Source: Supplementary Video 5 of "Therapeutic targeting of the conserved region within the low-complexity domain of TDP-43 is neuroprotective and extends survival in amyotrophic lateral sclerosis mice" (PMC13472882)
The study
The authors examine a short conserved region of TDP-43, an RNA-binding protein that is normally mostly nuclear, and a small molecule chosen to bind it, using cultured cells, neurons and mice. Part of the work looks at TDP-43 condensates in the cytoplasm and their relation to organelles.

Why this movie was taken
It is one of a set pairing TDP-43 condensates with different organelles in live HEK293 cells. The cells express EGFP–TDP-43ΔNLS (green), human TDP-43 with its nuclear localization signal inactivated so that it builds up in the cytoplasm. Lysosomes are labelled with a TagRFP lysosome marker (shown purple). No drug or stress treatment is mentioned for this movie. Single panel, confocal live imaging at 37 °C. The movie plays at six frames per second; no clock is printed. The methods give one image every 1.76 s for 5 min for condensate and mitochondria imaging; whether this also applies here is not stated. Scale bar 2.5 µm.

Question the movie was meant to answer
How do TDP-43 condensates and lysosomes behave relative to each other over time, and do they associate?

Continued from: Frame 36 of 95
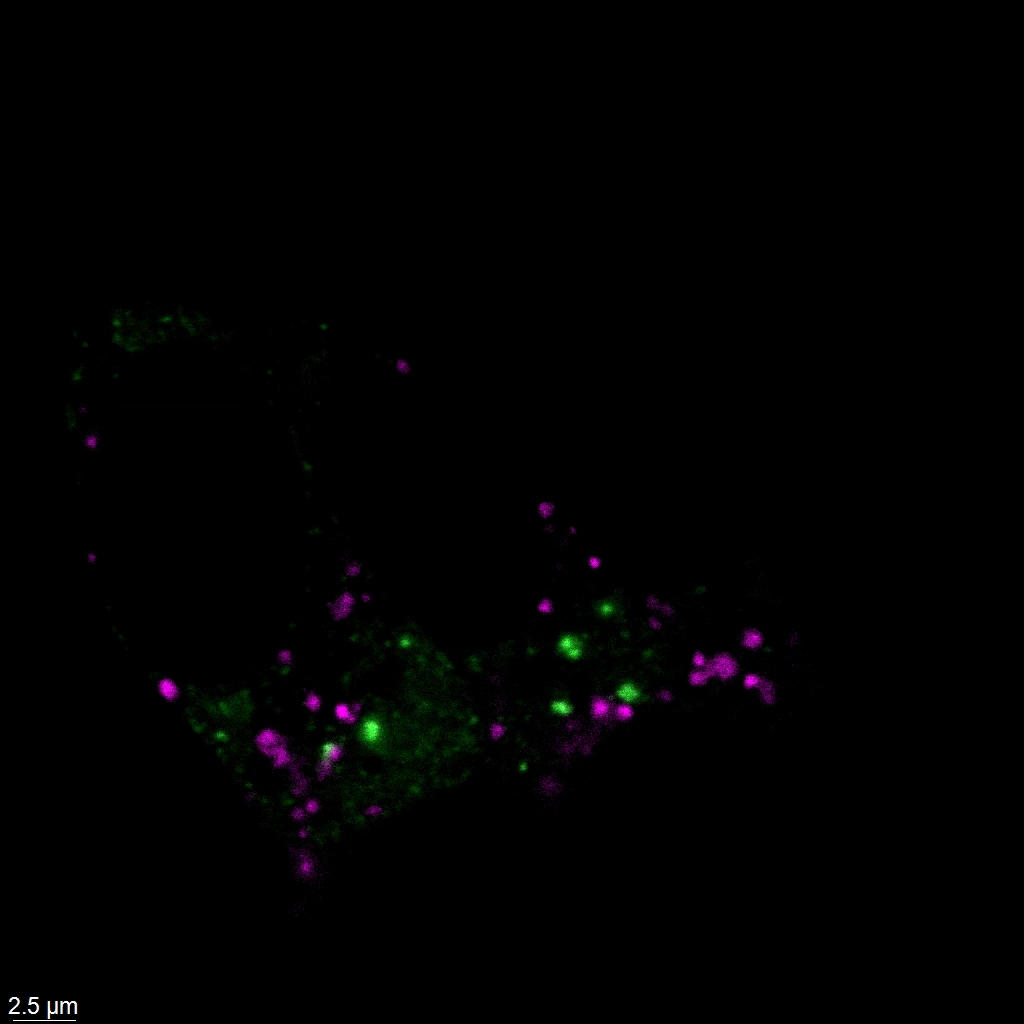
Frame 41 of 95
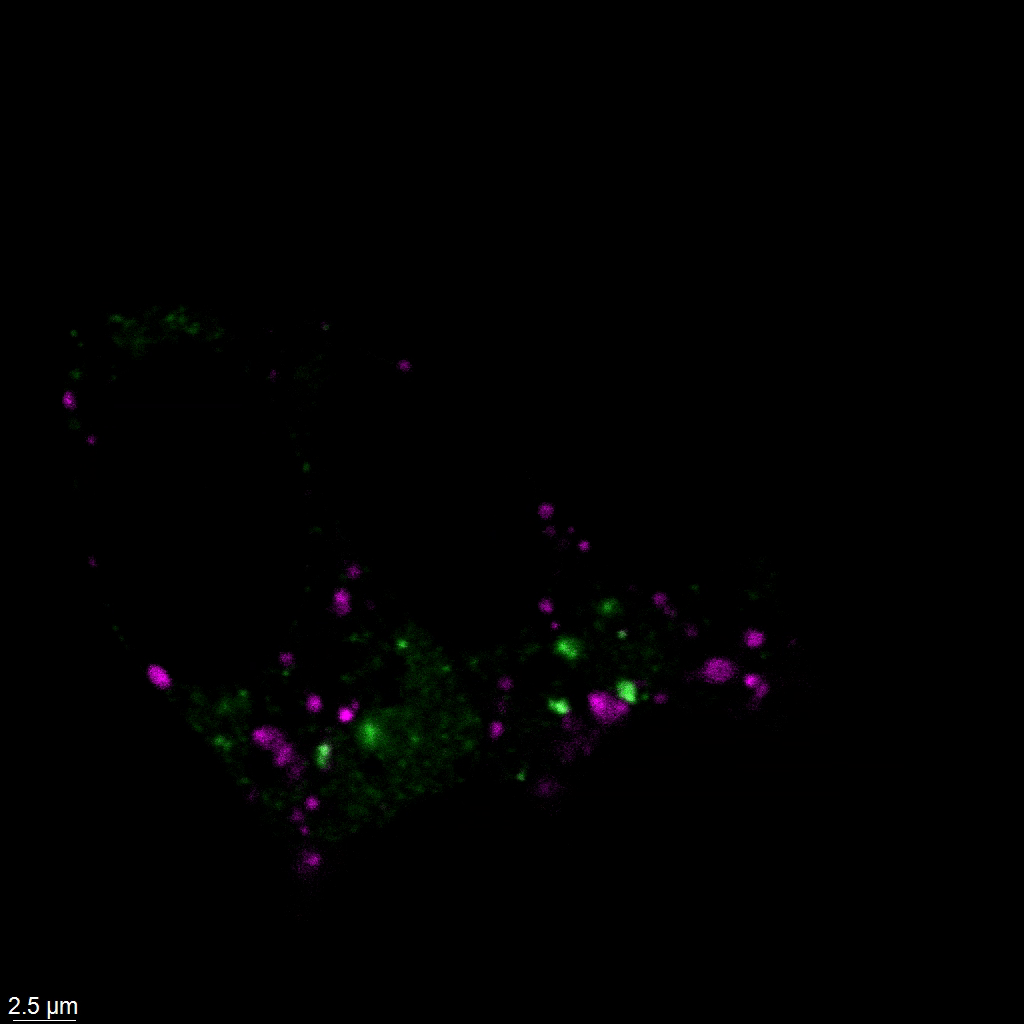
The best-associated TDP-43 condensate in the left-hand group loses most of its lysosome signal yet stays within about 0.2 µm of its former position and elongates to about 1 µm. Faint lysosome signal still overlaps its upper part, so the lysosome may have been transported away or slipped above or below the focal plane. If it left, the condensate was not dragged along and the docking was reversible; I therefore hold the case for lasting attachment less firmly.

The far-side condensate now offers the better contact: it remains against its newer lysosome, while that lysosome and its neighbour join into one continuous body, by fusion or close clustering. TDP-43 stays at the border, with no visible uptake. The far-right lysosomes also consolidate without a bright condensate, so condensates are not needed for such grouping.

The lysosome at the left cell edge reverses outward by about 0.6 µm, which fits bidirectional motor transport. The pool-edge condensate becomes hazier in place, probably through focus drift, with its lysosome spacing unchanged.

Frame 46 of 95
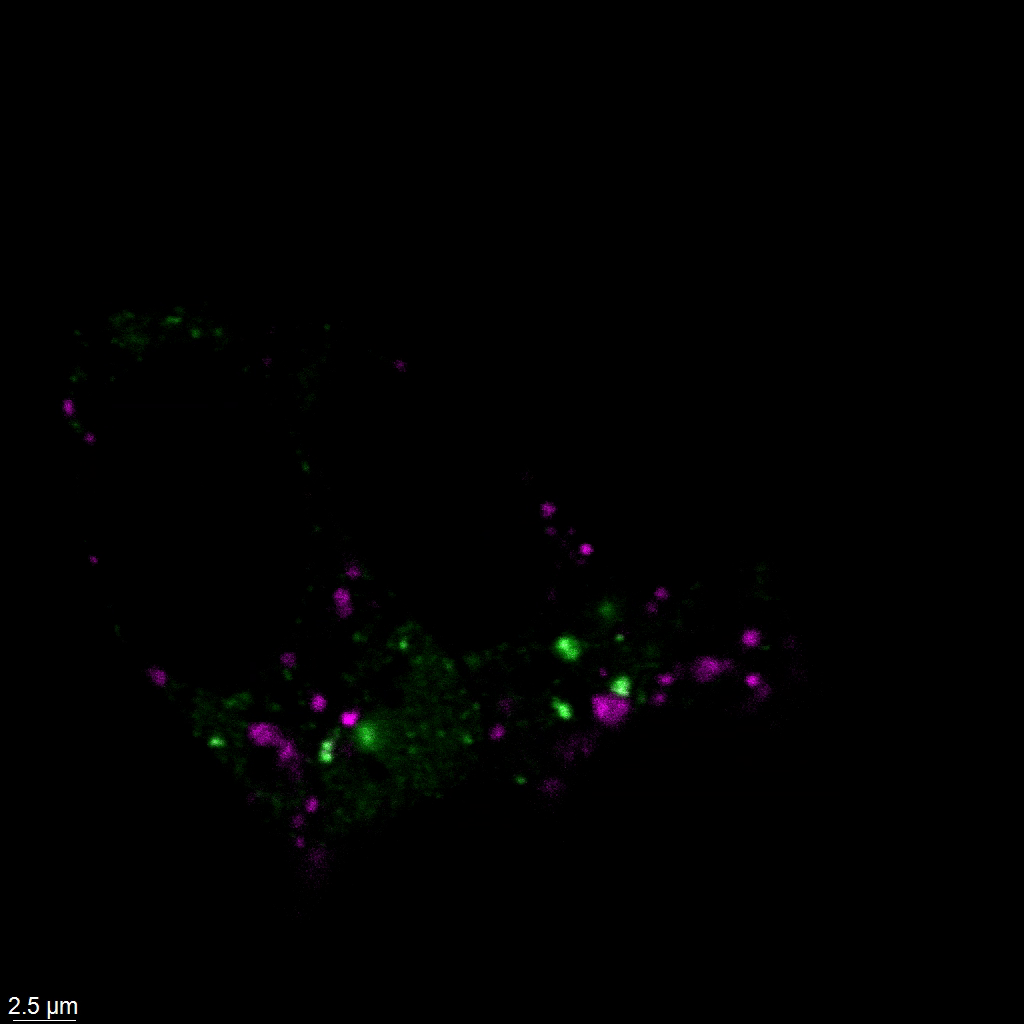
The far-side TDP-43 condensate stays against its lysosome but changes where it sits on the surface. It shifts about 0.3 µm, from the lysosome's upper right shoulder toward its top, while their centres stay about 1 µm apart and a thin overlap remains at the border. This fits a contact that holds but can slide, although rotation or reshaping of the lysosome, which now looks more like a single body, would give the same result. TDP-43 remains outside most of the lysosome signal, so uptake is not evident.

The best-associated condensate in the left-hand group becomes two-lobed, with weak lysosome signal still overlapping its middle. That keeps contact possible and makes complete departure of its lysosome less certain than I suggested.

The pool-edge lysosome moves closer to its condensate, narrowing their spacing from about 1.2 to 0.9 µm, so that distance is not fixed. The lysosome at the left cell edge loses about 70% of its signal close to where it was, and two small lysosomes near the largest condensate disappear; both fit transport or movement in depth. The largest condensate sharpens in place, probably through refocusing.

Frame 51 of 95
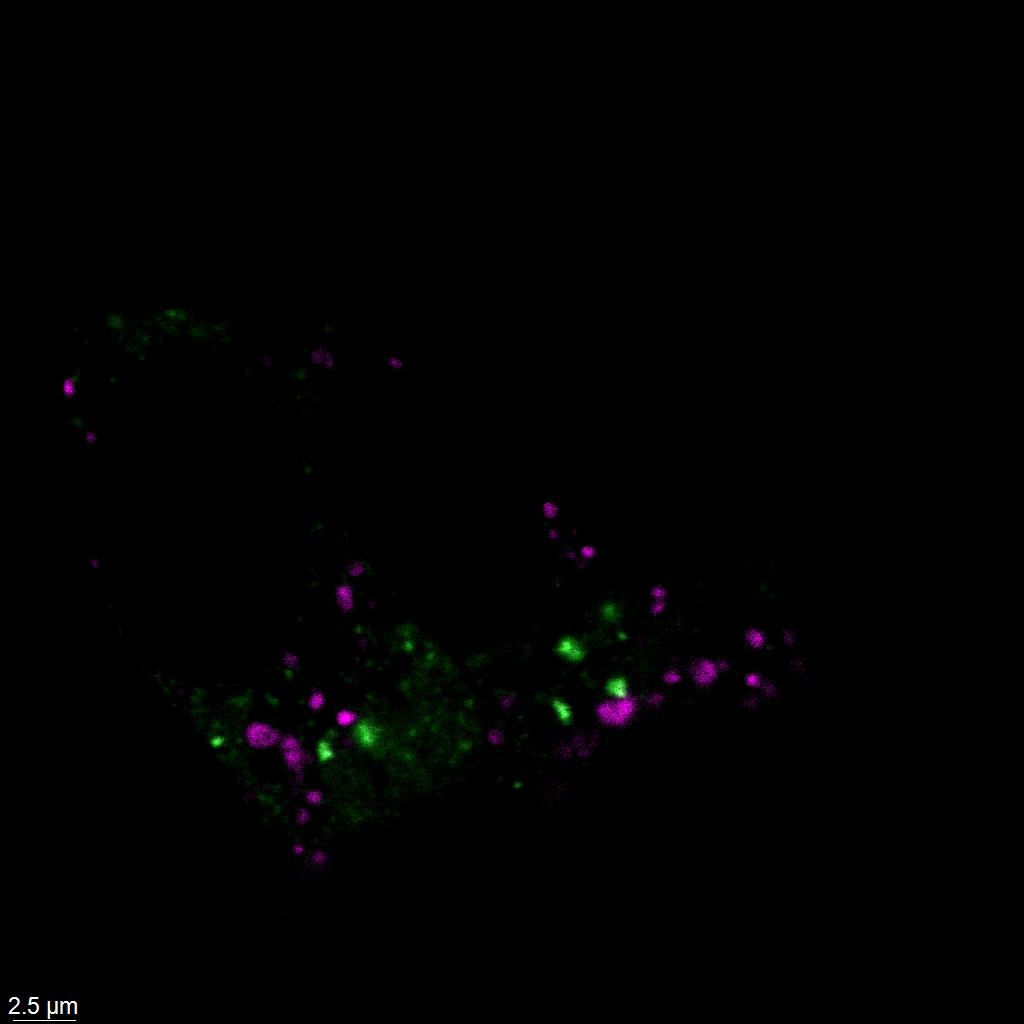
The far-side TDP-43 condensate keeps its lysosome contact while the lysosome changes shape beneath it. The lysosome's centre shifts about 0.3 µm and it broadens, yet the condensate moves less than 0.2 µm the other way and still sits on top, with overlap confined to their border. Contact in four successive images makes this the best case so far for lasting association among the bright condensates, but the unequal movement favours a loose, sliding contact over rigid attachment. The lysosome's uneven outline makes my single-body reading less certain; it could still be a tight cluster.

In the left-hand group, the two-lobed condensate becomes a compact body with a faint tail. It now has no more lysosome-channel signal than lysosome-free condensates of similar brightness, so its docking has probably ended. The pool-edge pair stays about 1 µm apart.

A lysosome beside the large dark area appears displaced by about 0.8 µm without a bright condensate, consistent with motor transport, and the one at the left cell edge, already dim, vanishes, by transport or movement in depth. The largest condensate remains irregular, again suggesting slow relaxation. No uptake is visible.

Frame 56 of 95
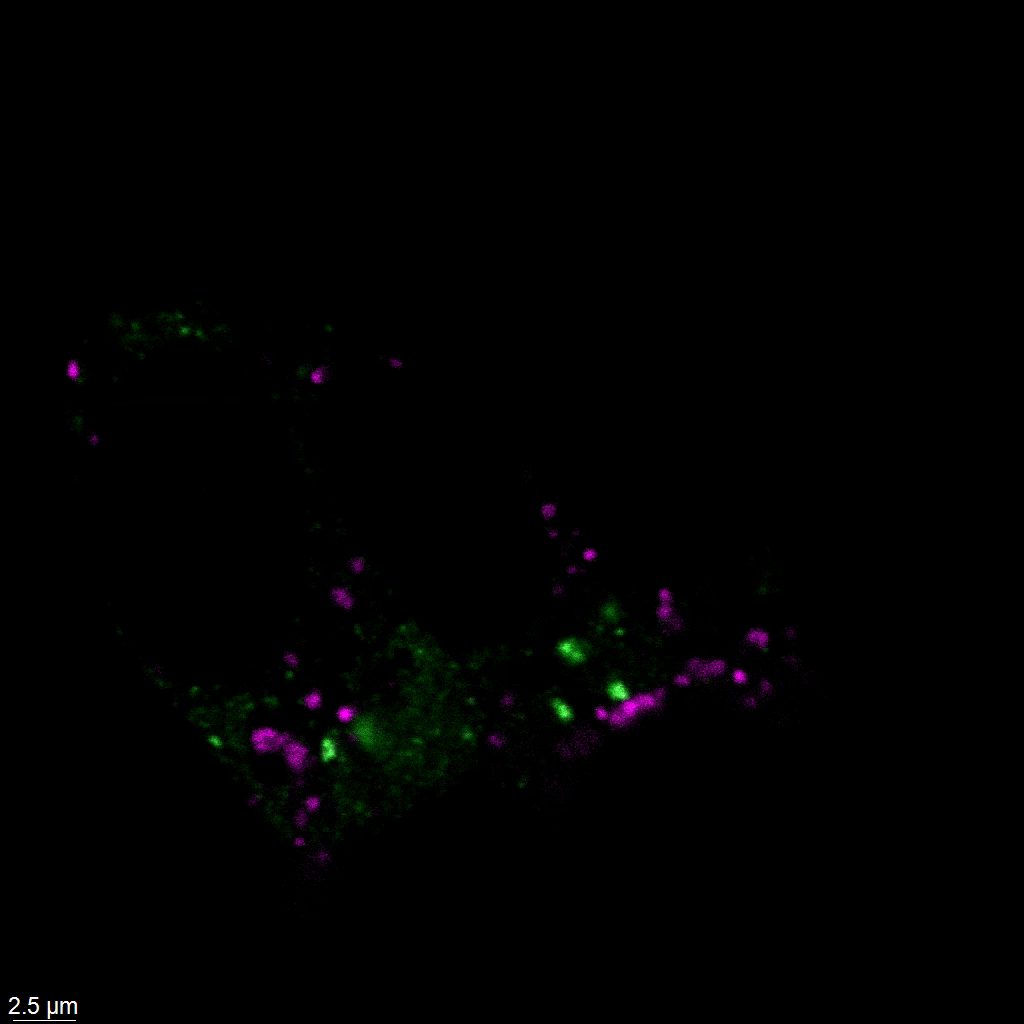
The far-side TDP-43 condensate keeps contact while the lysosomes beneath it are drawn out into a row. The broad lysosomal body is now an uneven strip about 2.3 µm long, with a small separate lysosome at one end, yet the condensate moves only about 0.15 µm and stays compact. This makes a tight cluster more likely than the single body I suggested earlier, although one lysosome stretching into a tubule could look similar. The next lysosomal group lengthens too, so motors are probably aligning lysosomes along microtubules. TDP-43 touches the strip only at its edge, with less overlap than before: the contact persists but neither spreads with the lysosomes nor suggests uptake.

The pool-edge condensate loses about half its peak TDP-43 signal in this one step while the other bright condensates stay bright. It may be moving in depth or starting to disperse; its lysosome remains about 1 µm away, so there is no sign that the lysosome is involved.

In the left-hand group, two lysosomes join or crowd together, while the formerly best-associated condensate becomes elongated with no clear lysosome overlap, further weakening its case for docking. Two lysosomes bordering the large dark area appear displaced by about 0.7 µm without a bright condensate. The largest condensate remains uneven, consistent with slow relaxation.

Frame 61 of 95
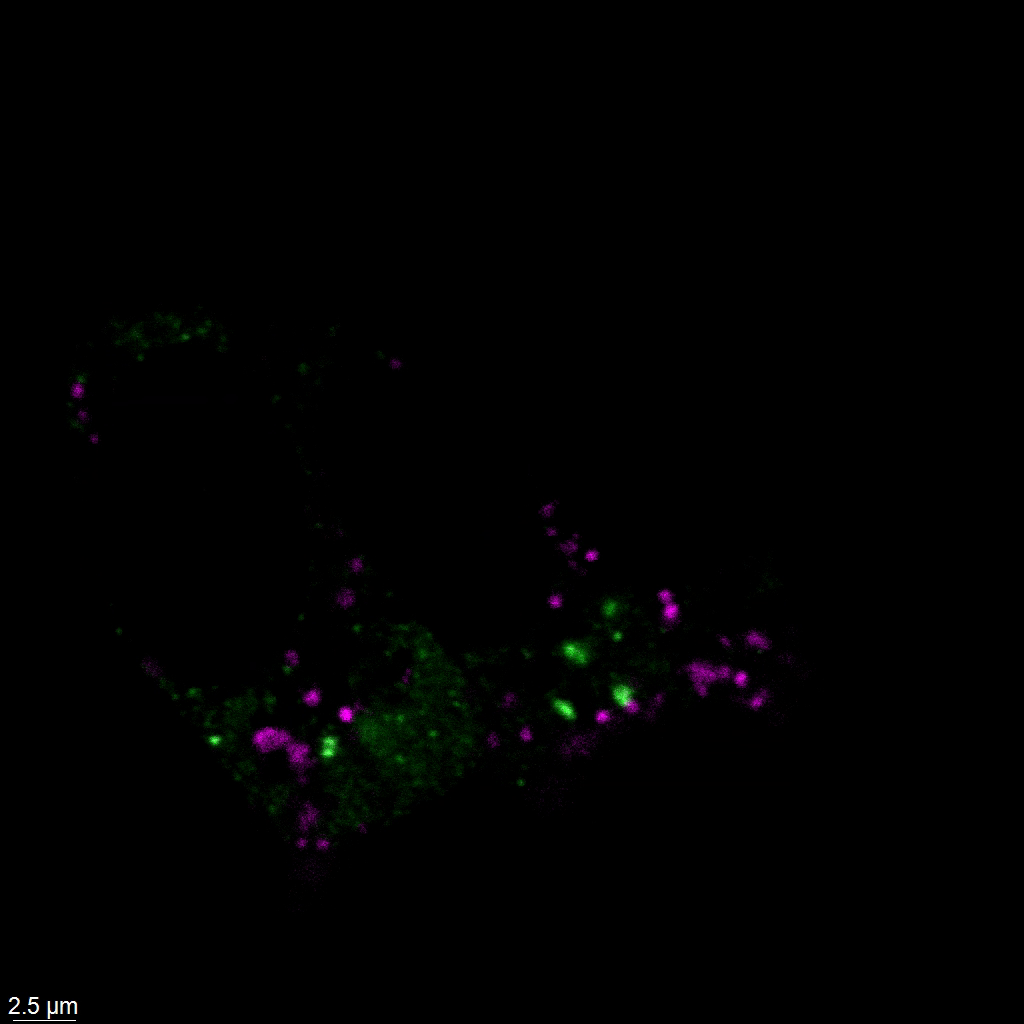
The lysosomal strip under the far-side TDP-43 condensate breaks up, but the condensate keeps a small lysosome at its lower edge. Most of the strip's signal is gone, leaving this compact lysosome and a faint remnant to one side, which favours a cluster over one stretched lysosome. Motors may have pulled its members apart, perhaps into the neighbouring group, which is now branched; departure in depth is also possible, although the separate lysosome at the strip's former end stays bright and in place. The condensate shifts only about 0.2 µm, toward the lysosome it still overlaps, so contact survives the loss of most lysosomal neighbours without TDP-43 being carried off. This fits local, reversible attachment, but chance crowding remains possible.

The pool-edge condensate fades again and is now only a haze within the granular pool, although its lysosome stays bright and in place. It is either leaving the optical plane or dispersing.

In the left-hand group, the formerly best-associated condensate is two-lobed again, with no clear lysosome overlap. The largest condensate also stays uneven and lysosome-free, while a lysosome near it brightens by transport or refocusing. No uptake is visible.

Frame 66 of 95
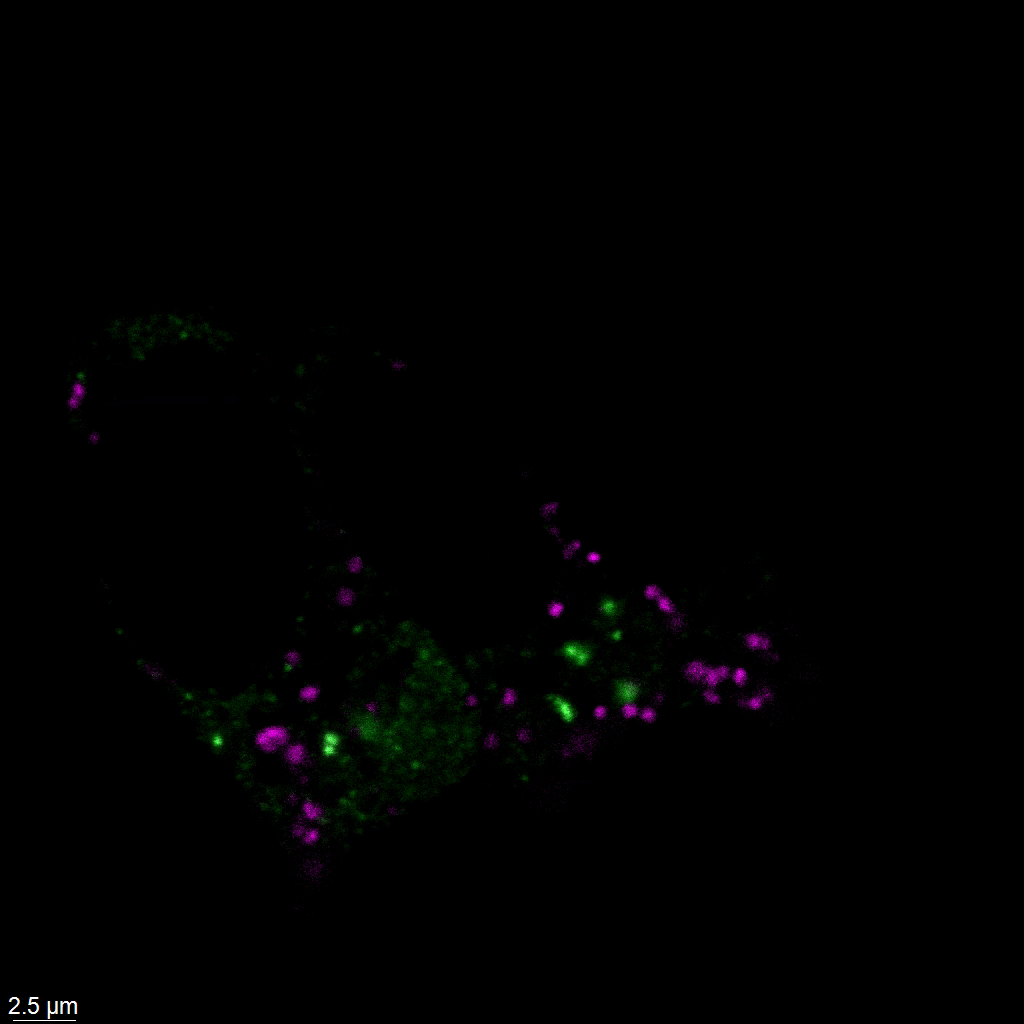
The far-side TDP-43 condensate stays near its lysosome, but their contact loosens. Their centres separate from about 0.5 to 0.8 µm and the lower overlap is nearly lost, while the condensate dims in place. Other bright condensates keep their signal, so it has probably shifted in depth by itself. A second lysosome now lies beside the first, and faint lysosome signal grazes the condensate's upper side, so a partner out of plane is possible. This favours changeable contact over fixed docking.

At the pool edge, the bright lysosome disappears from its place while the hazy condensate stays faint. A fainter lysosome appears above it, so the original moved or left focus, further weakening that link. Above the left cluster, however, the small TDP-43 punctum still touches its lysosome, making this modest pair a better candidate for lasting association.

The two joined lysosomes in the left-hand group separate again, so they were crowded, not fused. The bright, lysosome-free curved condensate continues to lengthen, to about 1 µm, so lysosome contact is not needed for reshaping. No uptake is visible.

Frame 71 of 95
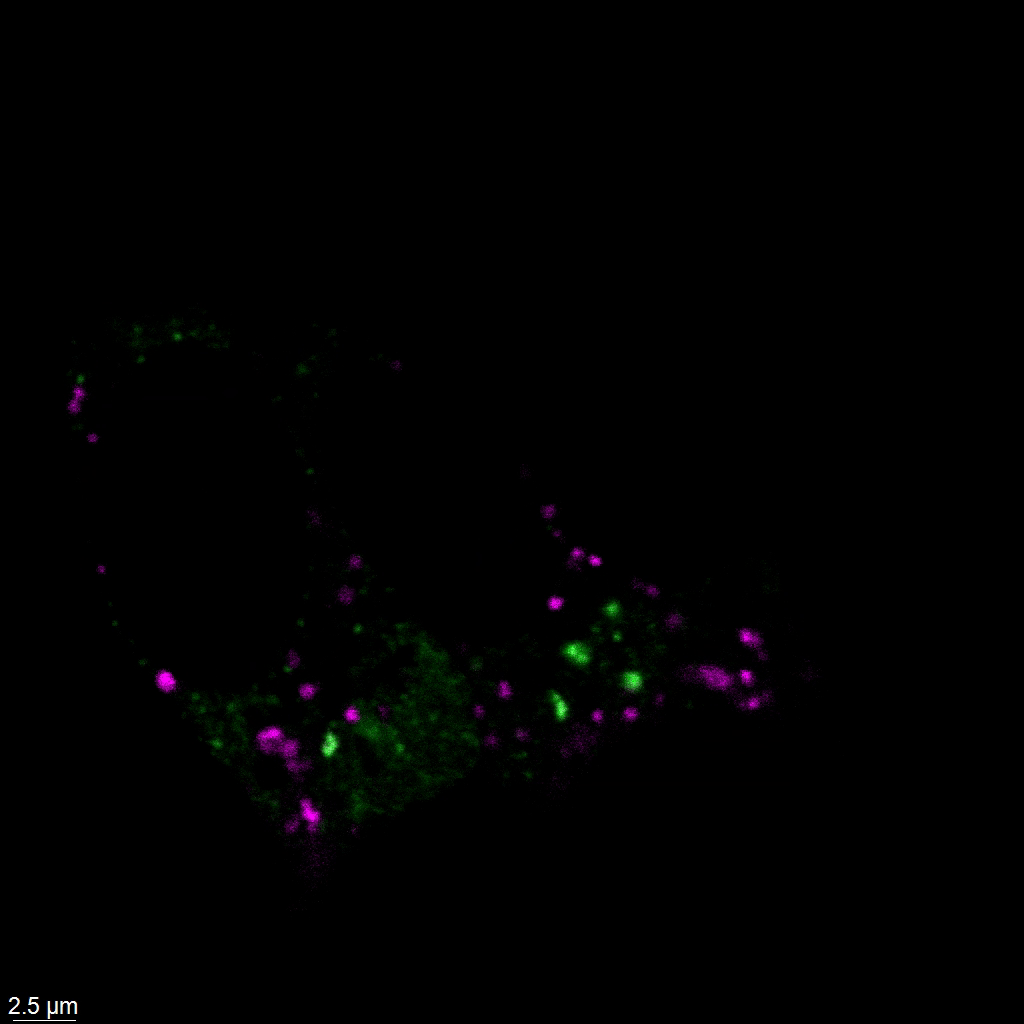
The far-side TDP-43 condensate now parts from the lysosome below it, so what looked like the longest-lasting contact of a bright condensate appears reversible. It brightens back into a compact body and shifts about 0.5 µm away while that lysosome stays nearly in place, widening their spacing from about 0.8 to 1.3 µm. The second lysosome beneath it disappears. A trace of lysosome signal at the condensate's lower rim leaves a small or out-of-plane partner possible, but stable docking to the visible lysosome is now unlikely.

Near the pool edge, a bright lysosome reappears about 1 µm from the hazy condensate: the original may have returned from another depth, but still without contact. Above the left cluster, the faint TDP-43 punctum still touches its lysosome and remains the best candidate.

Elsewhere lysosomes regroup without bright condensates: the far-right cluster merges or crowds into a body about 2 µm long. At the left cell edge a lysosome returns close to where one vanished, with nearly the same signal, so it was probably the same one moving out of the optical plane and back. The curved condensate stays elongated and the largest stays uneven, consistent with slow relaxation. No uptake is visible.

